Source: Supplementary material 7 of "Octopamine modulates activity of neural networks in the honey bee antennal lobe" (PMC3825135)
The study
The authors image calcium in olfactory projection neurons of living, restrained forager honey bees, with and without odor, before, during and after bathing the brain in octopamine (1 mM, 10 mM, then saline wash).

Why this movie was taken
It is most likely one of a set showing a single odor stimulation in one condition. The file does not say which odor (1-nonanol, 1-hexanol or 2-heptanone) or condition, and a recording without odor cannot be fully excluded. Projection neurons of the right antennal lobe were backfilled with Fura2-dextran. The patches appear to be glomeruli outlined by software, on black. Colour is false colour for calcium, from the 340/380 nm ratio; in the paper's scale red is an increase and dark blue a decrease. Odor recordings were made at 5 Hz, with 30 frames before a 2 s odor pulse; whether playback keeps this timing is not stated. No clock or scale bar.

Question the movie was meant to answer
Does calcium in each glomerulus change during the recording, in which direction, when, and for how long?

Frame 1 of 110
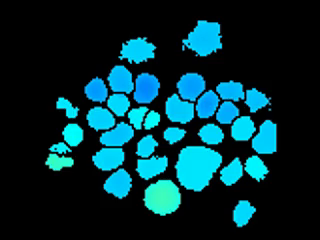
The antennal lobe is the bee's first olfactory relay, and each patch here is probably one glomerulus. From other work, receptor axons from the antenna sort by receptor type into roughly 160 glomeruli, where they excite projection neurons (PMC3807565). Local interneurons, many of them GABAergic, link the glomeruli and can silence weakly driven ones. The projection neurons then carry the odor pattern to the mushroom bodies and lateral horn. Octopamine, released in the lobe by VUM neurons that signal reward and arousal, could retune this circuit.

Because Fura2 was backfilled into projection neurons, the signal comes from their dendrites, not from receptor axons or interneurons. Calcium entering during spiking and synaptic input raises the ratio; inhibition of ongoing firing can lower it. The recording asks which glomeruli shift, in which direction and for how long.

The lobe is probably at rest, before any odor. Most of the roughly 30 glomeruli share a similar low-to-middle level, a cluster along one side sits somewhat lower, and one large round glomerulus and a small marginal one read higher. In companion recordings of this same lobe all glomeruli share nearly one level before odor, so the display is probably scaled to each glomerulus's own resting level. The differences would then be momentary departures from rest, through uneven spontaneous firing or noise, rather than lasting differences in dye or calcium. No response can be claimed yet.

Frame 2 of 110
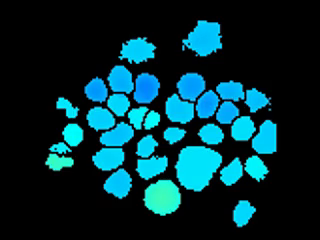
The projection neurons give no new information in this step: the frame repeats the previous one, so neither calcium nor measurement noise had a chance to change. Every glomerulus, including the lower cluster, the large round one and the small marginal one, therefore keeps exactly the level it had.

This sameness is not evidence of a quiet or steady lobe, and it cannot tell uneven spontaneous firing from noise. If playback otherwise follows the 5 Hz recording, the odor pulse is still far off. Steady calcium would in any case not mean silent neurons, because Fura2 and calcium clearance blur single spikes into a slow average.

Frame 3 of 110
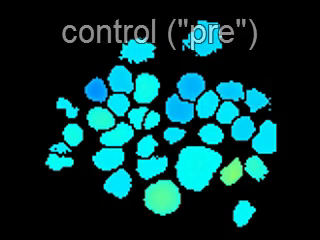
The projection neurons now show glomerulus-by-glomerulus shifts, and the label "control ('pre')" places this activity before octopamine. One of the lowest glomeruli rises to a middle level while a low one nearby hardly moves, and a small glomerulus beside the largest one rises most. The small marginal glomerulus falls, as does one in the low cluster, so the changes go both ways, though rises are far more common.

This patchiness fits spontaneous activity: in other bee recordings, antennal-lobe glomeruli are active and linked to each other even without odor (PMC10299490), probably driven by background receptor input and shaped by local inhibition. Measurement noise could look similar, and a single step cannot separate the two. If the 5 Hz timing holds, it is too early for an odor response.

Several glomeruli have changed rank, so lasting differences between them cannot explain the resting pattern.

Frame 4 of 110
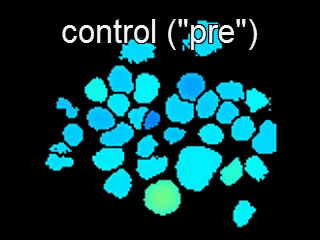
The projection neurons keep fluctuating without settling into a shared direction, as expected of a lobe not yet driven by odor. At one flank, a glomerulus that was among the lowest climbs above most of its neighbours, while the oval one beside it and several adjacent glomeruli fall. A small glomerulus nearby drops most, becoming the lowest in view. The rise beside the largest glomerulus has partly reversed, so it was brief, and falls now outnumber rises.

The group of neighbours falling together could reflect shared local inhibition or a lull in receptor input, but one step cannot show this. Such a steep fall is also suspicious: if frames are 0.2 s apart, calcium clearance reported by Fura2 would usually be slower, so measurement noise probably contributes, especially in small glomeruli averaged over few pixels.

By contrast, the large round glomerulus has stayed high throughout and edges up further, which is easier to explain by a run of stronger firing than by noise that changes from frame to frame.

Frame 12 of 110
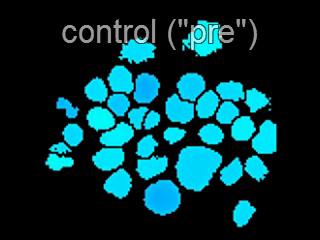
The projection neurons of the large round glomerulus lost their calcium over about eight frames (roughly 1.6 s at 5 Hz), going from the highest level in the lobe to among the lowest. The fall was uneven: it started steeply, paused at a middle level and then continued. It looks like clearance after a spontaneous burst with some firing still adding calcium on the way, although a short drift at the start of the recording could also contribute.

On the opposite flank, a low round glomerulus rose quickly and, with several neighbours, stayed raised for a few frames before dropping back. Meanwhile five neighbours in another group dipped together, then recovered unevenly. Shared background drive or lateral inhibition could link neighbours, but local movement or light scatter could too, and the oval member of the dipping group jumps back and forth like noise.

The lobe as a whole ends more uniform than it began. These rises and falls occur before the expected odor time, so they show spontaneous activity against which any odor response must be judged.

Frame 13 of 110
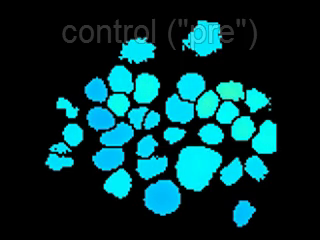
The projection neurons have split into local groups moving in opposite directions, undoing the uniformity of the previous frame. A chain of four neighbours on one flank, including the oval glomerulus, drops together, while two glomeruli directly beside it climb from low to fairly high, and a cluster on the opposite flank also rises. The large round glomerulus stays low, as expected if its earlier burst is over.

The chain overlaps only partly with the group that dipped before: the oval glomerulus and its upper neighbour take part in both, but the two lower members had not dipped, and both of the glomeruli now rising had. Membership of these groups therefore shifts from event to event. Shared background input or inhibition could still have lowered all four at once, although coincident independent fluctuation is possible. Rises this quick could be calcium entry during bursts. The fall is harder to explain, since at about 0.2 s per frame it outpaces typical clearance; slight tissue movement or light scatter could contribute. The opposing directions argue against a whole-field lamp change. At the stated timing, odor is still to come.

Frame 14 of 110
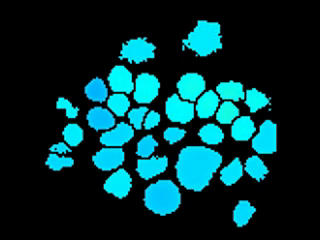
The projection neurons keep fluctuating without a shared direction, and the opposing groups of the previous frame are already loosening. In the cluster opposite the low chain, two adjoining glomeruli climb from low to fairly high while the two highest members slip back, so the group converges on one moderately raised level. The largest glomerulus falls, as do the small one between it and the chain and one at the far edge.

The chain itself splits: its two upper members stay low while the two lower ones partly recover. My suggestion that all four share one input or inhibitory source is therefore weaker; a common dip with different recoveries, or separate fluctuations, fits as well.

The two adjoining risers could reflect overlapping background drive or release from local inhibition, but light scatter between neighbours could also link them. Most of these steps are small enough for noise, and none resembles an odor response, still some 16 frames away at the stated timing.

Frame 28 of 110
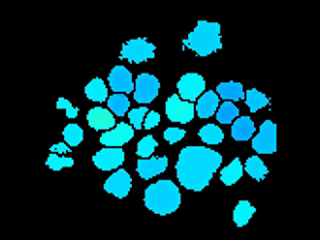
The projection neurons show their strongest bursts so far on the flank that holds the chain, with no lobe-wide response. The chain's uppermost glomerulus rises from low to a clear peak with two adjoining glomeruli, and all three fall back within about two to three frames. The oval glomerulus, second in the chain, is low when those three peak and has its own brief peaks before and after. A fourth neighbour peaks alone a moment later, just as the uppermost one is lowest. Shared background input could join the first three, whereas the staggered peaks of the others point to partly independent firing.

On the opposite flank, calcium declines in the cluster that had converged on a raised level. Three adjoining glomeruli fall unevenly, partly recover, then sink to among the lowest levels in the lobe, though separate jumps show that noise or independent bursts also contribute. In a companion recording of this lobe without odor, neighbours also rise and fall together more than distant glomeruli do, so local coupling is likely; light scatter could add to it.

The large round glomerulus stays low apart from slight late rises. At the stated timing, odor is only a few frames away, so this is still baseline.

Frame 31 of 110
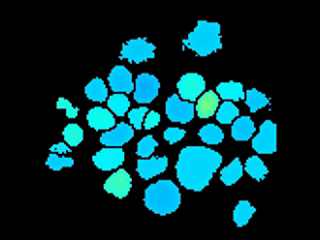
The projection neurons still show patchy bursts, not an odor response: the strongest rises begin before the expected odor onset and involve separate, scattered glomeruli. One lobed glomerulus at the lobe's edge jumps from a low level to the highest in view, then partly declines, as expected of a short burst followed by calcium clearance. An oval glomerulus across the lobe climbs over two steps to become the new peak, while the notched one touching it falls. That opposition argues against light scatter linking them and would fit lateral inhibition, though independent fluctuation is just as possible.

Two of the three very low glomeruli beside the oval one rebound in a single step while the third lags, so the calcium loss I described earlier was brief and its common cause is doubtful.

The last step shows no change anywhere, probably a repeated frame as at the start. Recorded odor onset may therefore come slightly later than the frame number suggests.

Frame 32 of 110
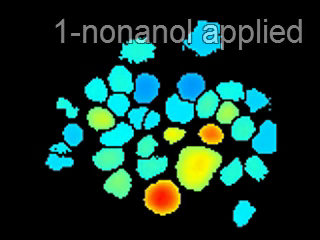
The projection neurons now respond to odor: the label reads "1-nonanol applied", which settles that this is an odor recording, before octopamine. In one step the large round glomerulus goes from among the lowest to the highest level in the lobe, an oval one across the largest glomerulus rises almost as far, and the largest itself and a small central one rise strongly. Two weaker responders join them: the oval member of the chain on the far flank and a glomerulus next to the oval responder. All six steps exceed any single-step change seen before odor.

Most likely, receptor neurons tuned to 1-nonanol release acetylcholine in their own glomeruli, and projection neurons there spike and admit calcium. The smaller rises in many other glomeruli fit broad, weak receptor input.

Some glomeruli go the other way. The round one touching the notched glomerulus falls from raised to among the lowest, and one at the opposite edge also drops. Interneuron inhibition could do this, but the oval neighbour's fall from its earlier peak may simply be a spontaneous burst ending. Persistence will help separate these.

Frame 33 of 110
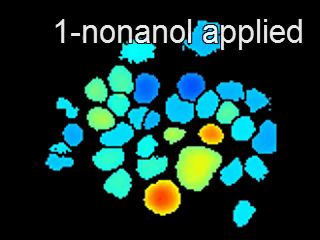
The projection neurons hold their strong odor response while calcium sinks across much of the surrounding lobe, so the 1-nonanol pattern gains contrast. The large round glomerulus and the oval one stay far above the rest, both slipping slightly, and the largest remains raised. Persistence over a second frame supports sustained receptor drive, though the small central responder already declines.

Many weakly active glomeruli fall, especially the group beyond the oval responder, where the weaker responder also loses part of its rise. The round one touching the notched glomerulus and a similarly low one across a gap from it fall further, which strengthens the case for inhibition. GABAergic interneurons recruited by the odor could be spreading it, arriving just after excitation; in other bees, blocking GABA-A receptors shows a fast inhibition strongest 0.25-0.5 s after odor onset (PMC10317235).

On the far flank the opposite happens: three adjoining glomeruli rise while the oval chain member among them stays high. That flank therefore probably receives odor-driven excitation too, which a lamp change or uniform movement could not explain. The small rises elsewhere have mostly reversed, so they were either brief input soon suppressed or ordinary fluctuation.

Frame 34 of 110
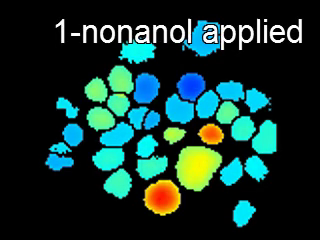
The projection neurons sustain the 1-nonanol pattern for a third frame, with the large round glomerulus, the oval one and the largest all edging up. The slight dip in the first two has therefore reversed, so this looks like a plateau in which continuing receptor drive brings calcium in about as fast as it is cleared.

The weaker glomeruli no longer sink together. Beyond the oval responder, the lobe-edge glomerulus jumps from low to a middle level and its inner neighbour rises less, so whatever lowered that group was brief there. Release from inhibition or a late, weak odor input could do this, but the jump is no larger than earlier spontaneous ones.

The round glomerulus touching the notched one falls slightly further and is now clearly the lowest, as lasting local inhibition would predict. The other low one stays as far below its usual level as a frame earlier, so it remains a second candidate for inhibition. On the far flank the three adjoining glomeruli keep rising, past the highest levels they had before odor in two of them, and the oval chain member stays raised; a slower odor response there is now plausible.

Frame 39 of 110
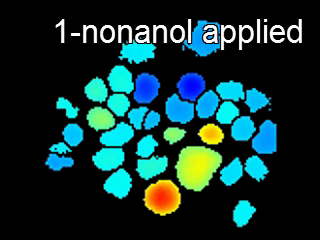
The projection neurons keep responding to 1-nonanol, but their glomeruli now follow different time courses. The large round glomerulus and the largest one hold their plateaus, while the oval responder declines step by step and the small central one slips slightly. At 5 Hz the pulse should still be on, so the oval's decline is probably receptor adaptation, synaptic depression or growing inhibition rather than odor ending. Dye bleaching is unlikely, since the ratio largely cancels it and other responders hold.

Calcium in the round glomerulus touching the notched one sinks further, and the low one across the gap follows with small reversals. A fall lasting over a second fits sustained GABAergic inhibition, possibly silencing ongoing firing; in other bees a slow GABA-B component is strongest 1-2.25 s after odor onset (PMC10317235). Lost receptor drive could look the same. The lobe-edge glomerulus drops quickly and stays low, so its rise was brief.

On the far flank, the oval chain member stays raised, though unevenly, while the three glomeruli around it climb, then slip part of the way back. In companion recordings of this lobe under octopamine the same flank also rises to 1-nonanol, so this is probably a genuine, weaker odor response with unequal decay.

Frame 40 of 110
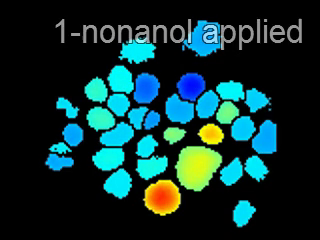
The projection neurons keep their 1-nonanol pattern as the odor label fades, probably because the 2 s pulse is ending. The large round glomerulus, the largest and the oval responder stay almost unchanged, and the oval's decline has paused. No drop at this moment is not surprising: odor takes time to clear from the antenna, and calcium must then be pumped out of the dendrites, so one frame cannot show whether these cells outlast the stimulus.

The clearest rise is in the weaker responder next to the oval one, which climbs again from a low-middle to a moderately raised level while its neighbours barely move. It had jumped with the odor and has flickered above its resting level since, and this step exceeds anything it did before odor, so uneven firing within its odor response is likelier than a separate spontaneous burst.

The round glomerulus touching the notched one stays the lowest, whereas the low one across the gap recovers slightly. On the far flank the oval chain member and some neighbours slip further. The oval one is still above its resting level, so its response is waning or pausing rather than absent.

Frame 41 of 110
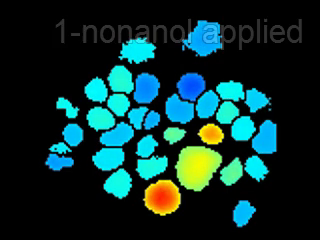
The projection neurons in the two suppressed glomeruli are regaining calcium while the excited ones still hold theirs, as the odor label fades almost completely. The round glomerulus touching the notched one makes its clearest upward step since odor onset, though it remains the lowest, and the one across the gap rises again. Weakening GABAergic inhibition as odor drive wanes could let their background firing resume; a chance upswing is also possible, so the trend must continue to count.

The large round glomerulus stays high, and the largest and the oval responder edge up, so excitation shows no sign of ending. Odor lingering at the antenna, continued firing or slow calcium clearance could sustain it. The small central responder is the exception and keeps falling.

The weaker responder beside the oval one drops back to just above its resting level, as in the earlier swings within its odor response. Another glomerulus, flanking the largest, now jumps from low-middle to moderately raised, probably a spontaneous event like the one it showed near the start.

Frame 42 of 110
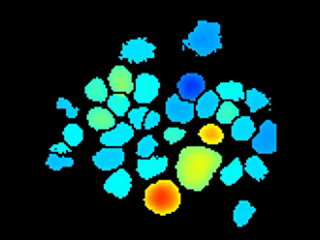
The projection neurons still hold their excitatory pattern in the first frame without the odor label, but the two suppressed glomeruli now part ways. The one across the gap climbs in a single step to an ordinary resting level, as expected if inhibition ends and its background firing resumes. The round one touching the notched glomerulus slips back instead, so the recovery I linked to waning inhibition there looks premature. Inhibition may last longer locally, or the two falls may have had different causes.

Two far-flank glomeruli close to the recovering one also rise to moderately raised levels. The one directly beside it passes its highest pre-odor level, and the other, the oval chain member, had already answered the odor. Shared release from inhibition or an odor-off burst could lift all three; one frame cannot rule out a spontaneous group event.

The largest glomerulus and the large round and oval responders slip only slightly, while the small central one falls more. The burst flanking the largest has already reversed, confirming that it was brief.

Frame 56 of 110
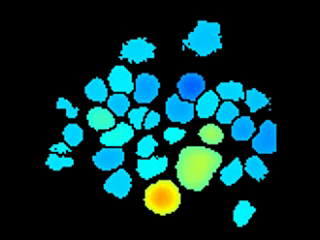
The projection neurons on the far flank answer the end of the odor with a second wave of calcium. Within three frames of the label's disappearance, the oval chain member climbs above its peak during the odor and stays well raised for about two seconds at 5 Hz. A glomerulus at the lobe edge and the one across the gap, both low during odor, overshoot their resting levels for a few frames, and several neighbours rise with them. Rebound from inhibition could do this; in other bee recordings some glomeruli switch from inhibition to excitation after odor (PMC11377060). A shared burst of background drive is possible, and slight movement could contribute, though the oval one's long elevation speaks against movement alone.

The main responders come down at their own pace. The oval responder rises briefly, then drops over about a second and settles at a middle level. The large round one holds for several frames before declining, and the largest sinks only slightly. Simple clearance poorly explains that delay; lingering odor or persistent firing probably keeps calcium entering.

The round glomerulus touching the notched one only just reaches its resting level before sinking to the lobe's lowest, which fits renewed or prolonged inhibition. The group beyond the oval responder also dips.

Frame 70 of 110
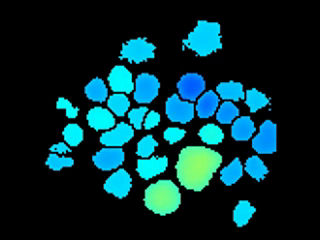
The projection neurons are losing their 1-nonanol response at rates that differ by glomerulus. Calcium in the large round one now runs down almost steadily over about 2.8 s if frames are 0.2 s apart, so it no longer exceeds the largest, which declines only slightly. The oval responder beside the largest falls more unevenly, almost to its neighbours' level, and the far-flank oval's off-wave ends within the first second. The large round glomerulus lost its early spontaneous rise faster, so waning but continued firing probably slows its decline, although a larger calcium load also takes longer to clear. The largest, still raised some 5 s after the odor label disappeared, may keep receiving receptor input, or may simply clear calcium more slowly.

The two glomeruli suppressed during odor fluctuate out of step: the one across the gap recovers while the round one touching the notched glomerulus is at its lowest, then they swap before both end low. The round one nevertheless averages clearly below its pre-odor level throughout, so prolonged post-odor inhibition remains possible beneath the flicker. The other weak glomeruli mostly fluctuate.

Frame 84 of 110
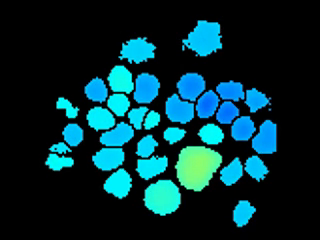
The projection neurons of the two main 1-nonanol responders now clearly separate. Calcium in the large round glomerulus keeps running down toward the level of its weaker neighbours, while the largest glomerulus is almost flat, more than 8 s after the odor label disappeared if the 5 Hz timing holds. Clearance alone should bring it nearer to rest, so calcium probably still enters through persistent firing or lingering receptor input. Slow baseline drift there cannot be excluded.

Elsewhere, ordinary bursting resumes. One small far-flank glomerulus peaks and fades within about a second, as expected of calcium entry followed by clearance. Later, the oval glomerulus touching the notched one peaks briefly, then sinks low.

The round glomerulus suppressed during odor swings between the lobe's lowest levels and near-rest without holding any recovery, and its average stays below its pre-odor level. The one across the gap only fluctuates and ends low. The group beyond the oval responder has now also sunk below its pre-odor level. Such a spreading decline could be lasting inhibition or weaker background drive, but a slow drift of the recording would look the same.

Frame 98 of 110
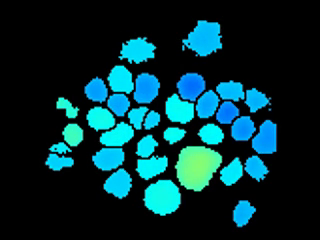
The projection neurons have almost lost the 1-nonanol response, except in the largest glomerulus. Calcium in the large round glomerulus completes its slow, almost steady decline and now nearly matches its weaker neighbours. The largest stays nearly flat about 11 s after the odor label disappeared, if frames are 0.2 s apart, so prolonged firing or residual receptor drive there remains likelier than slow clearance, though baseline drift is still possible.

Around them, the pattern of flicker resembles the pre-odor lobe, but not its level: many weak glomeruli on both flanks now sit below where they were before odor. Prolonged inhibition, less background drive or slow drift could do this. Most glomeruli beyond the oval responder briefly rise together while several far-flank ones fall, but this largely reverses within a few frames; opposing background drive or slight brain movement could cause it. The notched glomerulus then rises and stays raised for about a second. Finally, two lobe-edge glomeruli and two nearby far-flank ones rise close together, probably a shared burst.

The round glomerulus suppressed during odor swings between very low levels and just below its resting level and ends low.

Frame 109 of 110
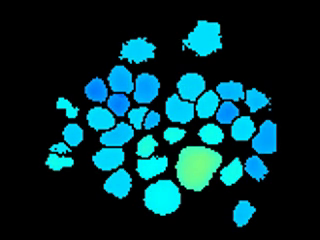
The projection neurons are back in spontaneous fluctuation, apart from the largest glomerulus, which stays raised about 13 s after the odor label disappeared at 5 Hz. In companion recordings of this lobe under 10 mM octopamine and after washout, the same glomerulus also ends above its pre-odor level, so a response tail is likelier than chance drift; persistent firing, lingering receptor drive and slow clearance remain possible causes. Its return to the pre-odor level is not captured. The large round responder stays almost flat among its weaker neighbours, as expected once most odor-driven calcium has cleared.

The shared jump on the far flank reverses quickly. Calcium then dips in many upper glomeruli on both flanks, including the notched one and the round and oval ones touching it, and these three end by recovering together. Waning background drive or shared inhibition could cause this, as could slight movement; a uniform lamp change is unlikely because one small central glomerulus climbs meanwhile.

This joint recovery weakens my earlier suggestion of lateral inhibition between the oval and notched glomeruli. The round one, suppressed during odor, goes from the lobe's lowest level to a middle one, but its repeated swings rule out claiming a lasting recovery. Many weak glomeruli still average below their pre-odor level.

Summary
Receptor axons excite projection neurons within each antennal-lobe glomerulus, and local interneurons can suppress them; Fura2 reports the resulting calcium in projection-neuron dendrites. Times assume 5 Hz playback. For the first 6 s, before octopamine ("pre"), the glomeruli fluctuate individually and in loose groups of neighbours, probably through spontaneous firing plus noise. When the 1-nonanol label appears (frame 32, about 6 s), calcium jumps within one step in the large round glomerulus, the oval one across the largest, the largest itself and a small central one, and less strongly in an oval far-flank glomerulus and one beside the oval responder. Two round glomeruli fall through most of the pulse, probably through GABAergic inhibition. Just after the label is gone (frame 42, about 8 s), the far flank rises again: its oval glomerulus peaks above its odor level at frame 45, and two glomeruli that were low during odor briefly overshoot. The main responders outlast the label, then separate: the oval falls unevenly, and the large round one declines almost steadily to near its neighbours' level by frame 98 (about 19 s). The largest stays raised to frame 109 (about 22 s), when many weak glomeruli sit somewhat below their pre-odor level.

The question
The movie answers this largely for strong responders: compare frames 13 and 33. Calcium stays high through the odor (frames 32–41) and beyond it, falling close to rest about 6 s after the label in the oval and 8–11 s after it in the large round glomerulus; for the largest, no endpoint is seen. The small central one declines during the odor and is near rest within about a second of its end. The far flank responds too: its oval glomerulus is raised during odor and again for about 2 s after it (frame 45), and companion recordings of the same lobe under octopamine also show 1-nonanol responses there. The round glomerulus touching the notched one clearly decreases, below its whole pre-odor range in nine of ten odor frames (frame 39), and it falls again in the 1 and 10 mM octopamine recordings. The one across the gap decreases less reliably: it falls at 1 mM but not at 10 mM. Later lows in weak glomeruli cannot be told from drift. One recording per condition in one lobe and unconfirmed timing limit all durations.

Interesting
First, the large round glomerulus lost an early spontaneous rise in about 1.6 s but took many seconds after odor, while the largest stayed raised. Prolonged firing or receptor input could carry an odor trace. The different durations are clear, and in companion recordings under 10 mM octopamine and after washout the largest also ends above its pre-odor level; the cause is uncertain, since larger calcium loads clear more slowly and the baseline may drift. Longer recordings, air-only controls, and simultaneous electrophysiology and receptor-axon imaging would test it.

Second, the end of the odor produced its own pattern. The far-flank oval glomerulus peaked again, and two glomeruli low during odor swung above rest, while the round one touching the notched glomerulus barely recovered. Rebound and unequal inhibition could explain this; inhibition followed by post-odor excitation is known in bees (PMC11377060). Confidence is moderate that the wave occurred and low that it is an odor-off response, because the companion recordings show little or no second peak of the far-flank oval. Repeated odor pulses, with and without GABA-receptor blockers such as picrotoxin and CGP54626 (PMC10317235), would help.

Third, neighbouring glomeruli rose or fell together without odor, suggesting shared background input or interneuron coupling. A companion recording without odor shows the same: close neighbours correlate more (about 0.4 on average) than distant pairs (below 0.1). Confidence in the coupling is moderate and in its cause low, since movement and light scatter also link neighbours. Long no-odor recordings with motion correction, then antennal-nerve silencing, could separate these.

